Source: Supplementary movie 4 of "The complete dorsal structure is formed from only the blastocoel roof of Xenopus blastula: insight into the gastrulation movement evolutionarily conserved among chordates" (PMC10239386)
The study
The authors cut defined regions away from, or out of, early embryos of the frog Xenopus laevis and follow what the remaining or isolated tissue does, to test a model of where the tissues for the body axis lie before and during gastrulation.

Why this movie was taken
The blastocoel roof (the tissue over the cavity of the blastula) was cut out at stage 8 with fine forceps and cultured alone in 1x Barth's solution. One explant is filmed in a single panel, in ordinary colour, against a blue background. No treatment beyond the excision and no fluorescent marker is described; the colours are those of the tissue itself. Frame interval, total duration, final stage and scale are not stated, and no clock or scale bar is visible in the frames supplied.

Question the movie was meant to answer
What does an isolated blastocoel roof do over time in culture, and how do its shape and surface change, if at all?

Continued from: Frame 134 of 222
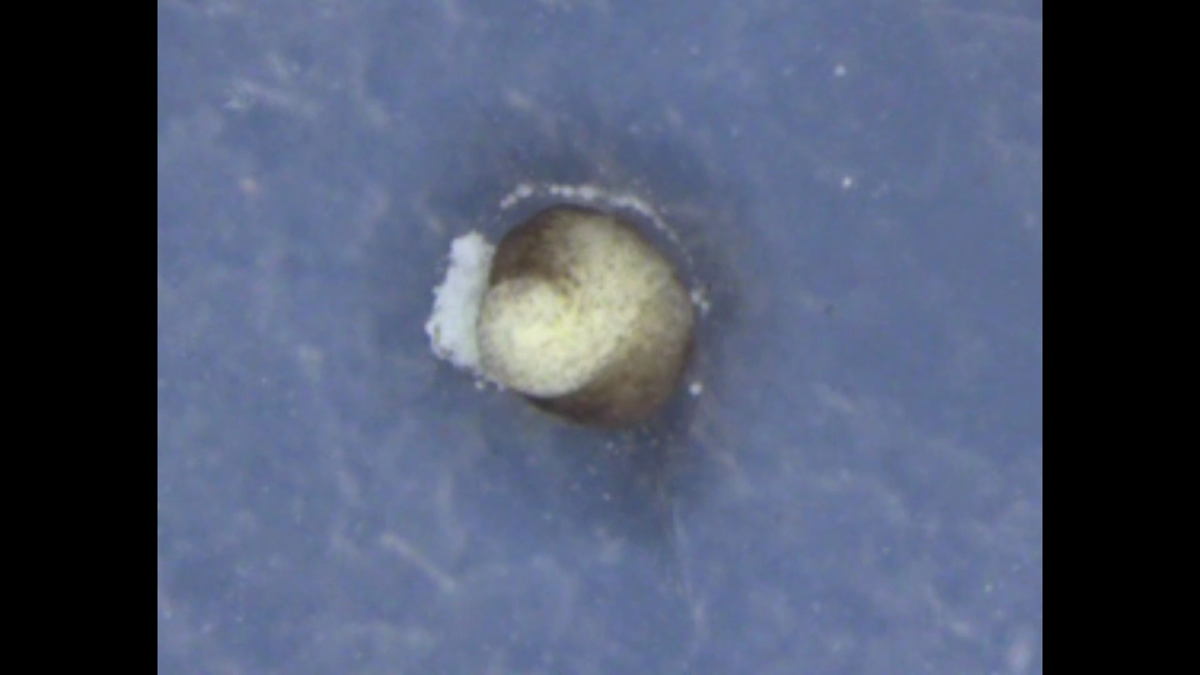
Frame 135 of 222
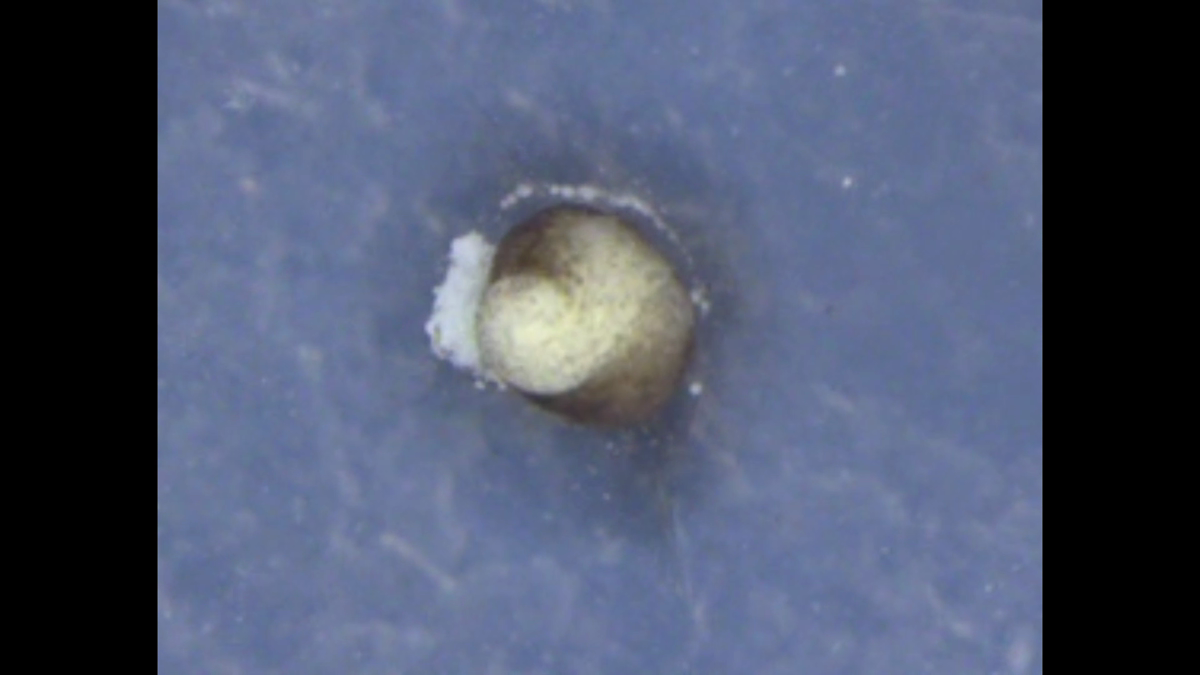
The explant holds its lobed, compact form, while the pale lobe continues its slow retreat from the pigmented flank by about one hundredth of the explant's diameter in this single frame step. The dish stays still and flecks elsewhere on the visible face drift the same way, so the step probably belongs to a slow turning of the surface. The outline neither lengthens nor rounds up measurably, and there is no sudden collapse or recoil.

The corner remains a sharp inward crease where the pale and pigmented surfaces meet, and a dark edge still underlines the lobe on its other side. The lobe is probably a raised fold held in place by cohesion among its cells and tension in the surrounding epithelium, though shading could make the relief look greater. The chalky mass also stays put, and no new cells are visibly shed, so the flecked surface appears to remain cohesive after the earlier loss.

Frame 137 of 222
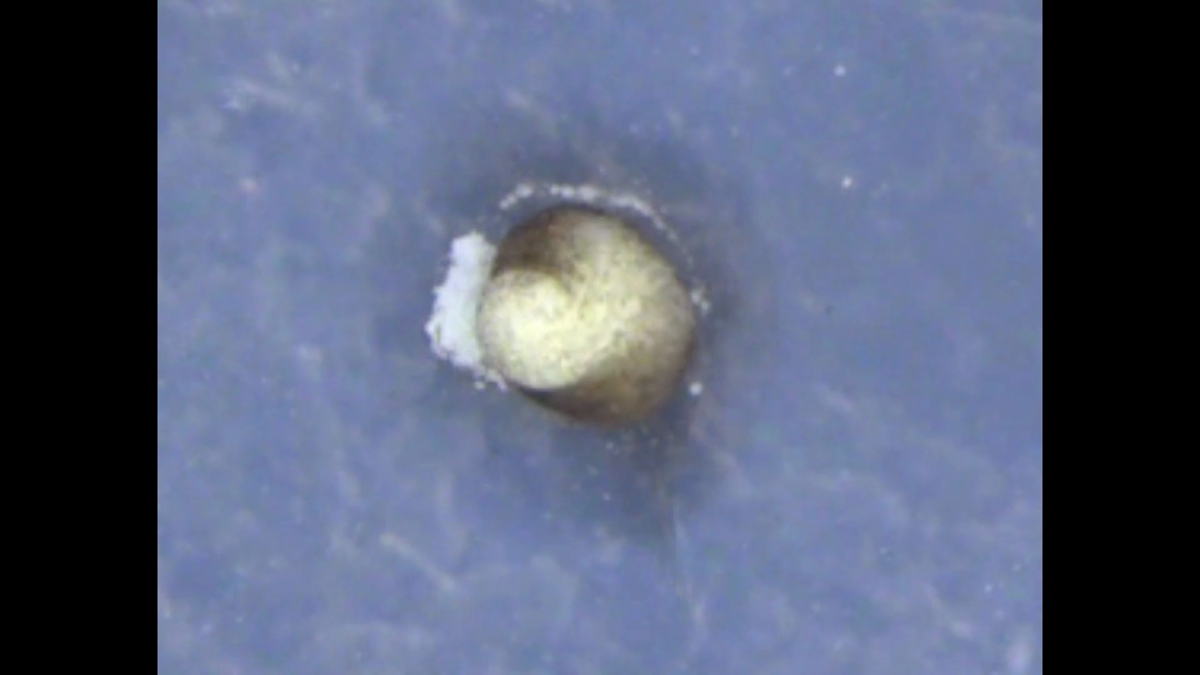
The pale lobe keeps easing back from the pigmented flank it had overrun. Its border there retreats slightly in both frame steps, exposing a little more pigmented epithelium, while its opposite side edges toward the pigmented corner. The explant's outline and the shed chalky mass stay in place, so this is not drift of the whole piece. The retreat continues at much the same slow pace as before, without a pause.

Both sides of the lobe move the same way, and flecks on the rest of the visible face follow, moving less toward the edges. That is the pattern of a ball turning, so a slight roll of the explant inside its unchanged outline, of about three degrees, is the simplest explanation. Tension in the stretched epithelium, or contraction of the pigmented cells in the corner, could add to it or supply the force. The corner crease persists and no further cells are visibly shed, so the surface stays cohesive. There is still no elongation.

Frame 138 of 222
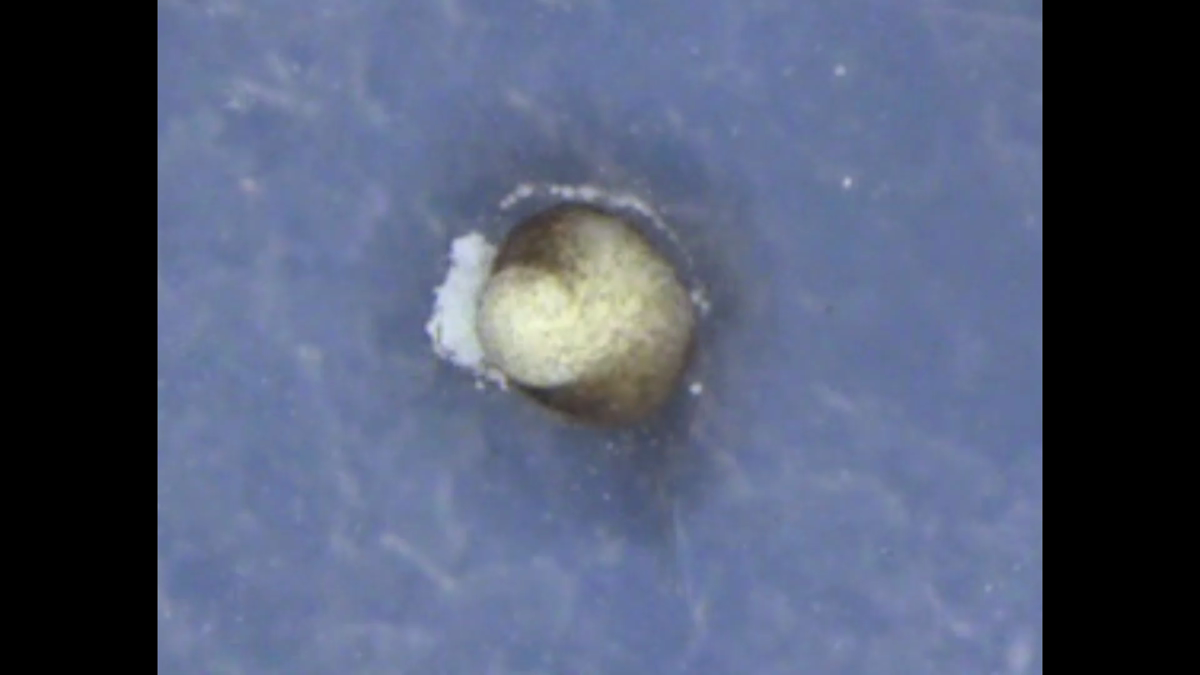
The explant holds its form over this single frame step while its surface goes on turning slowly. The pale lobe eases back again from the pigmented flank and toward the pigmented corner, by about one hundredth of the explant's diameter, and its neighbours move with it while the dish stays still. The slow reversal therefore continues without speeding up or stopping. The shared direction again fits a slight roll of the explant, although gradual relaxation of tissue tension against viscous, cohesive cells could contribute.

The crease between lobe and corner stays sharp and the dark edge still underlines the lobe's other side, so the fold has not visibly flattened. The chalky mass remains beside the explant and no further cells are visibly shed, which suggests that the surface remains intact. The whole piece stays compact, with no elongation.

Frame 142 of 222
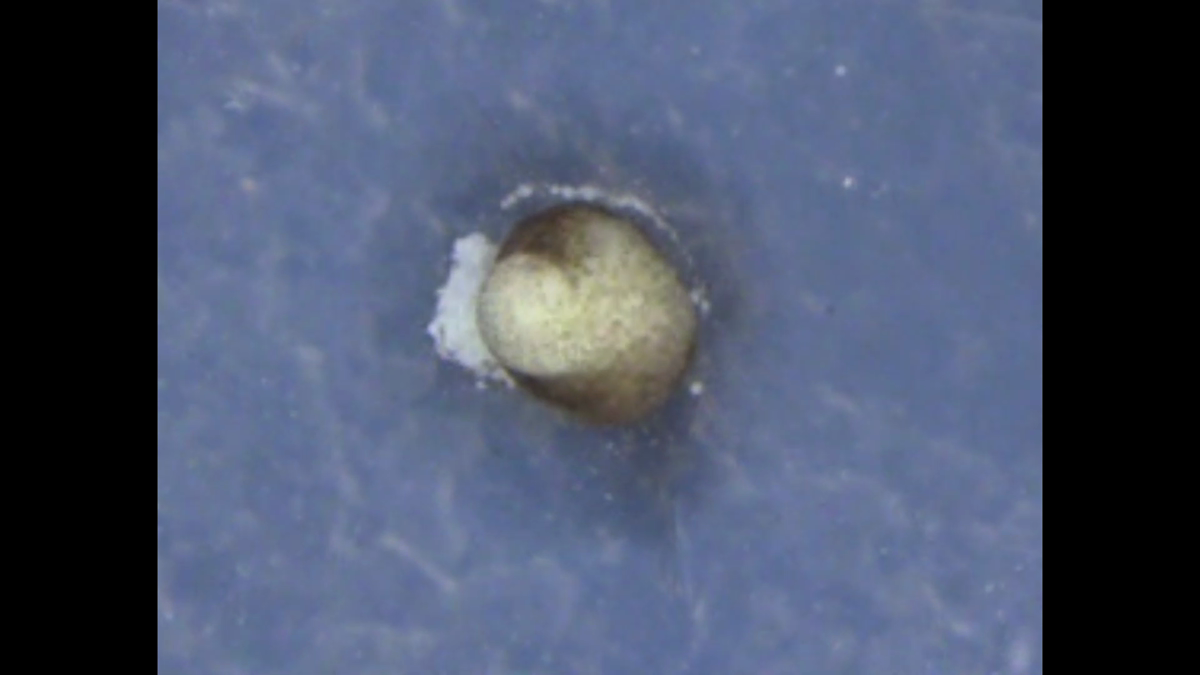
The pale lobe keeps withdrawing from the pigmented flank it had overrun, and the retreat is now clear. Its border there gives ground in small, steady steps, uncovering a broader belt of pigmented epithelium, while its opposite side advances by a similar amount into the pigmented corner. The lobe keeps nearly the same width, so it is being carried across as a cohesive unit rather than contracting or flattening in place.

Tissue beyond the corner shifts less than the lobe, but in the same direction, and motion falls off toward the edges of the visible face as it would on a turning ball. A slow roll of about six degrees accounts for most of what moves here, so rolling is now the leading explanation, with local sliding or refolding along the creases a smaller part. What turns the explant cannot be seen; a shift of weight as its tissues change shape is one possibility, and recoil of stretched epithelium another.

The outline holds its compact form and the chalky mass stays put, so there is still no elongation.

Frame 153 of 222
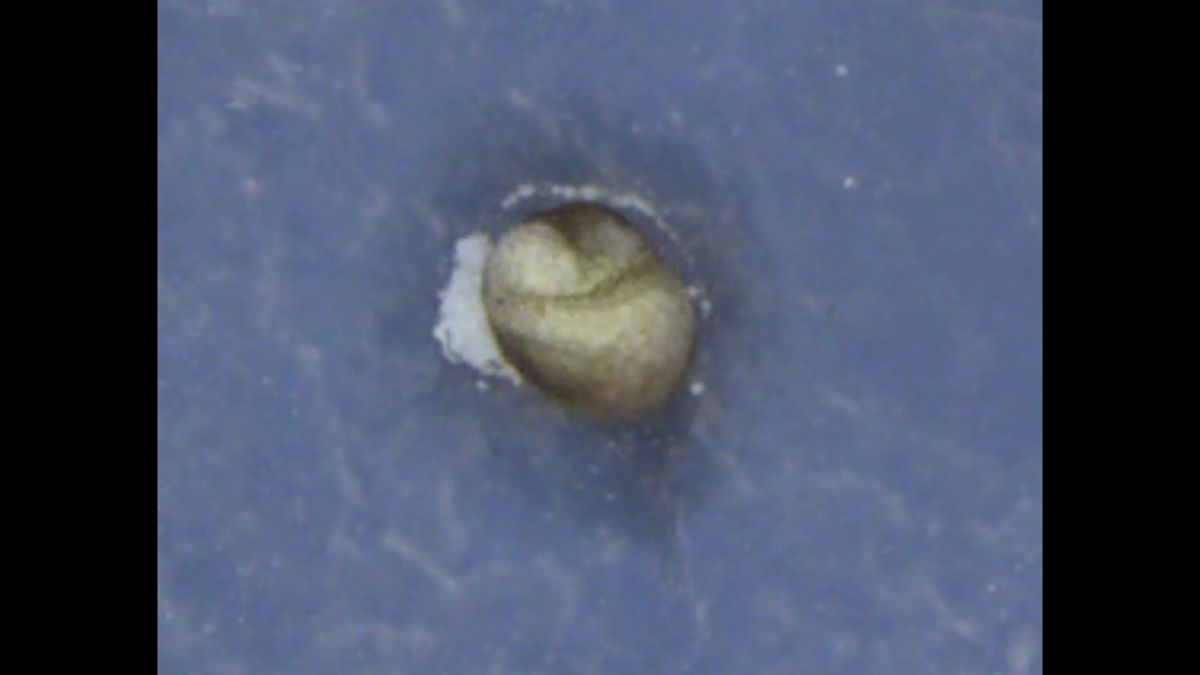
The pale sector buckles along a new groove, dividing the broad lobe into a small rounded bulge beside the pigmented corner and a wider band next to the pigmented flank. A faint line of flecks appears across previously smooth tissue around mid-interval, then lengthens and sharpens into a continuous dark crease reaching toward the opposite flank. The whole visible face meanwhile goes on turning slowly, so the lobe is carried along and folded at the same time.

Flecks gather along the crease as it deepens, which would fit apical constriction concentrating pigment, as known in bottle cells and neural hinge cells. Compression between the pale sheet and slower neighbours could produce the same fold, and shading would darken it. Nothing here identifies the groove as a blastopore or neural groove.

Meanwhile the old step beside the pigmented flank softens, so that fold is probably flattening as the new one forms. The roll explains most of the shift of the surface but would not by itself make a crease within tissue already in view, so the groove is real folding. The explant becomes slightly narrower and more angular, without clear elongation.

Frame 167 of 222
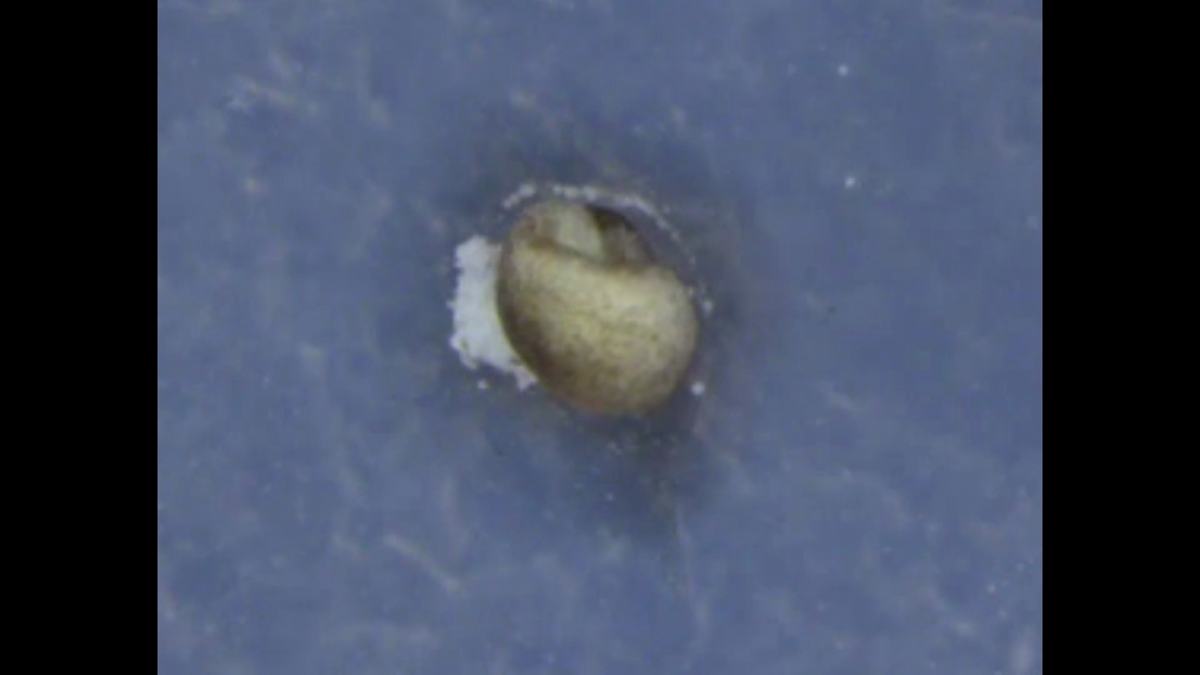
The explant keeps rolling slowly, and the groove becomes an overhanging fold as the broad flecked epithelium passes in front of the small pale bulge and the pigmented corner, leaving both recessed behind a rounded lip. The advance is gradual and uneven: the lip moves far on the side next to the chalky mass and hardly at all at its opposite end, so it appears to pivot.

Rolling accounts for most of this motion: the bulge and corner shift the same way, the sheet's trailing side widens into view, and a turn of more than 15 degrees fits the movement of the flecks. A nearly still end is also expected close to the edge of a turning ball, and turning alone can hide a hollow behind its rim. The fold itself formed by real buckling, but how much it deepens here is uncertain. Pigment collects along part of the lip, which could mark contracted apical surfaces or pigmented cells carried to the bend. Nothing visible shows cells passing inward, so this is not evidence of involution.

The old step beside the pigmented flank has disappeared into a continuous, finely speckled surface. As that side draws in, the chalky debris follows it, so it is probably still loosely attached. The explant becomes slightly narrower but no longer, so it still shows no convergent extension.

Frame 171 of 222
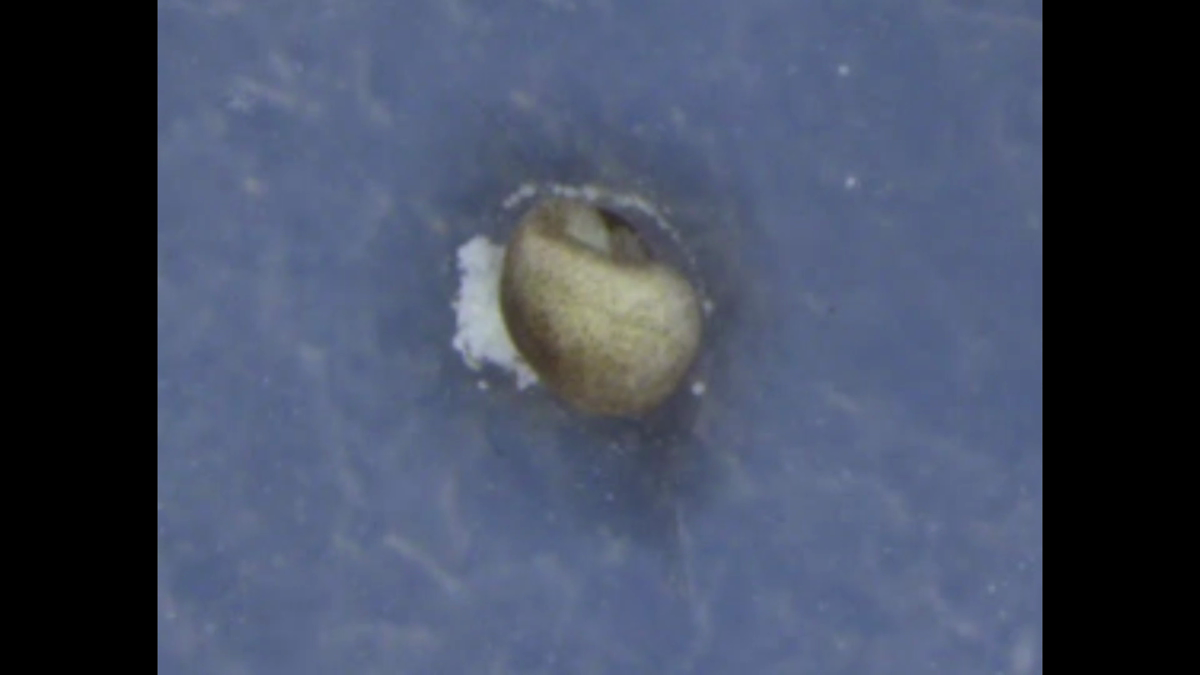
The explant keeps turning slowly, carrying the lip of the flecked epithelium farther across the recess, most on the side next to the chalky mass. There it hides more of the pigmented tissue and the pale bulge, narrowing what shows of it, while the opposite end moves less.

A brown patch that seemed part of the lip now lies behind its clean, paler edge. At least some of the pigment I placed along the lip therefore probably belongs to the recessed tissue, which weakens the case for apical contraction there.

More pigmented, flecked surface emerges along the flank facing the debris, and the faint line of flecks across the middle of the sheet moves with its surroundings. Both are what a roll would produce, and a turn of about six degrees accounts for nearly all the motion, so tightening of the fold is not demonstrated, though a little may be hidden within the roll. The surface stays cohesive, and the explant shows no clear elongation.

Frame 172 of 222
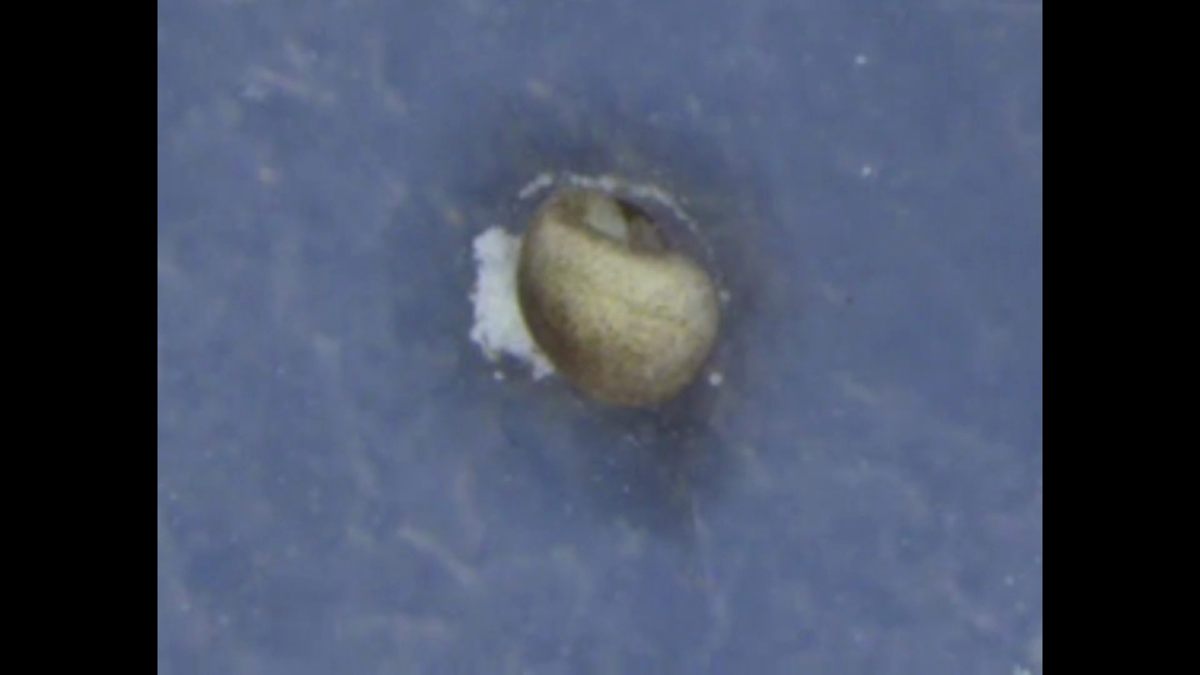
The explant holds its folded, compact form over this single frame step. It appears to jump sideways, but the chalky mass, the arc of debris and marks on the dish all shift with it by about the same amount. This is therefore a movement of the dish or camera, and the tissue has neither migrated nor rolled.

Relative to its neighbours, the flecked epithelium keeps its lip over the recess. The pale bulge and pigmented corner remain partly exposed, and any further advance of the lip is too small to resolve. The faint line of flecks across the sheet also keeps its place. The fold and the debris survive the disturbance without visible recoil, collapse or new shedding, so the fold is probably held by cohesion and epithelial tension. The step does not show which force maintains it, and there is no elongation.

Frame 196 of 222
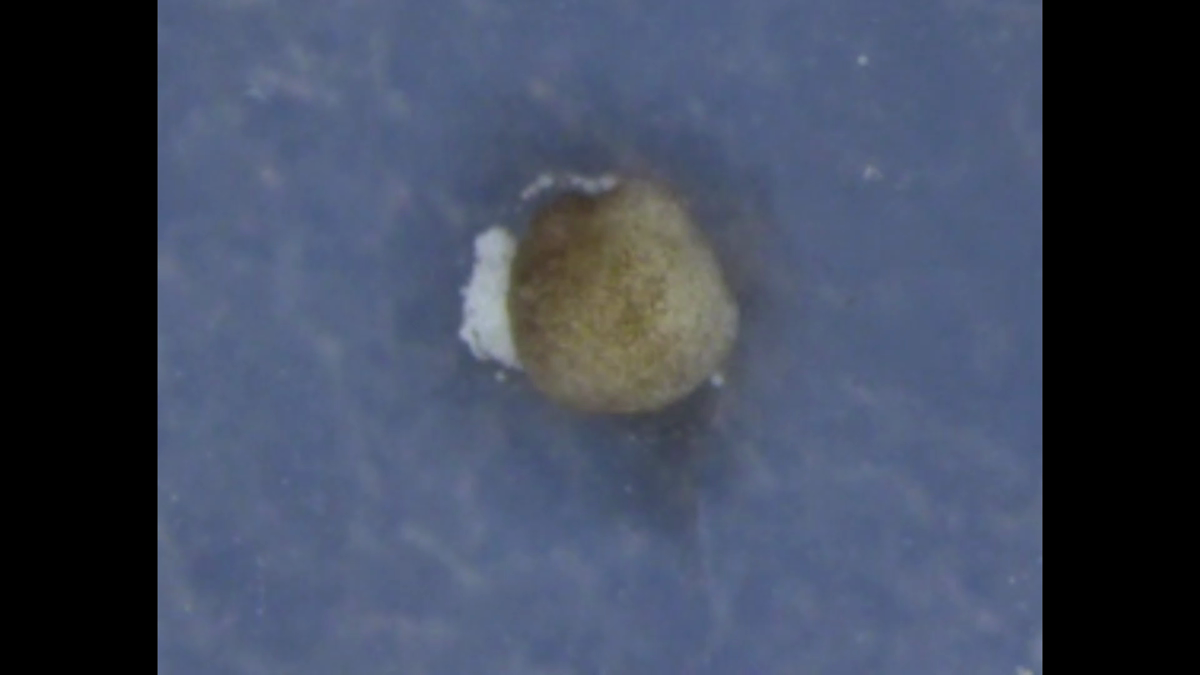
The explant goes on rolling slowly and then tips over, presenting a different face. As it turns, the lip passes in front of the pale bulge and pigmented corner until they are a sliver, while a browner, speckled belt comes into view from the side next to the chalky mass and moves across. Then, within about two frame steps, the recess goes out of sight over the far edge, the brown belt jumps to the middle of the face, and the paler tissue is carried to the flank opposite the chalky mass. Dish marks hold still, so the tissue itself moved.

Because the jump continues in the direction of the earlier drift, it is best read as a speeding-up of the same roll rather than sudden sealing; the fold is probably hidden beneath, and its fate cannot be judged. A slow shift in balance as the tissue reshaped could have tipped it. Over the next few frames the piece also turns a little within the plane of view, as if settling into a new resting position.

The visible face is about a fifth to a quarter larger and bluntly angular. Such an abrupt gain is a new view, not growth. Its epithelium looks continuous, with no exposed deep cells evident and no axial elongation.

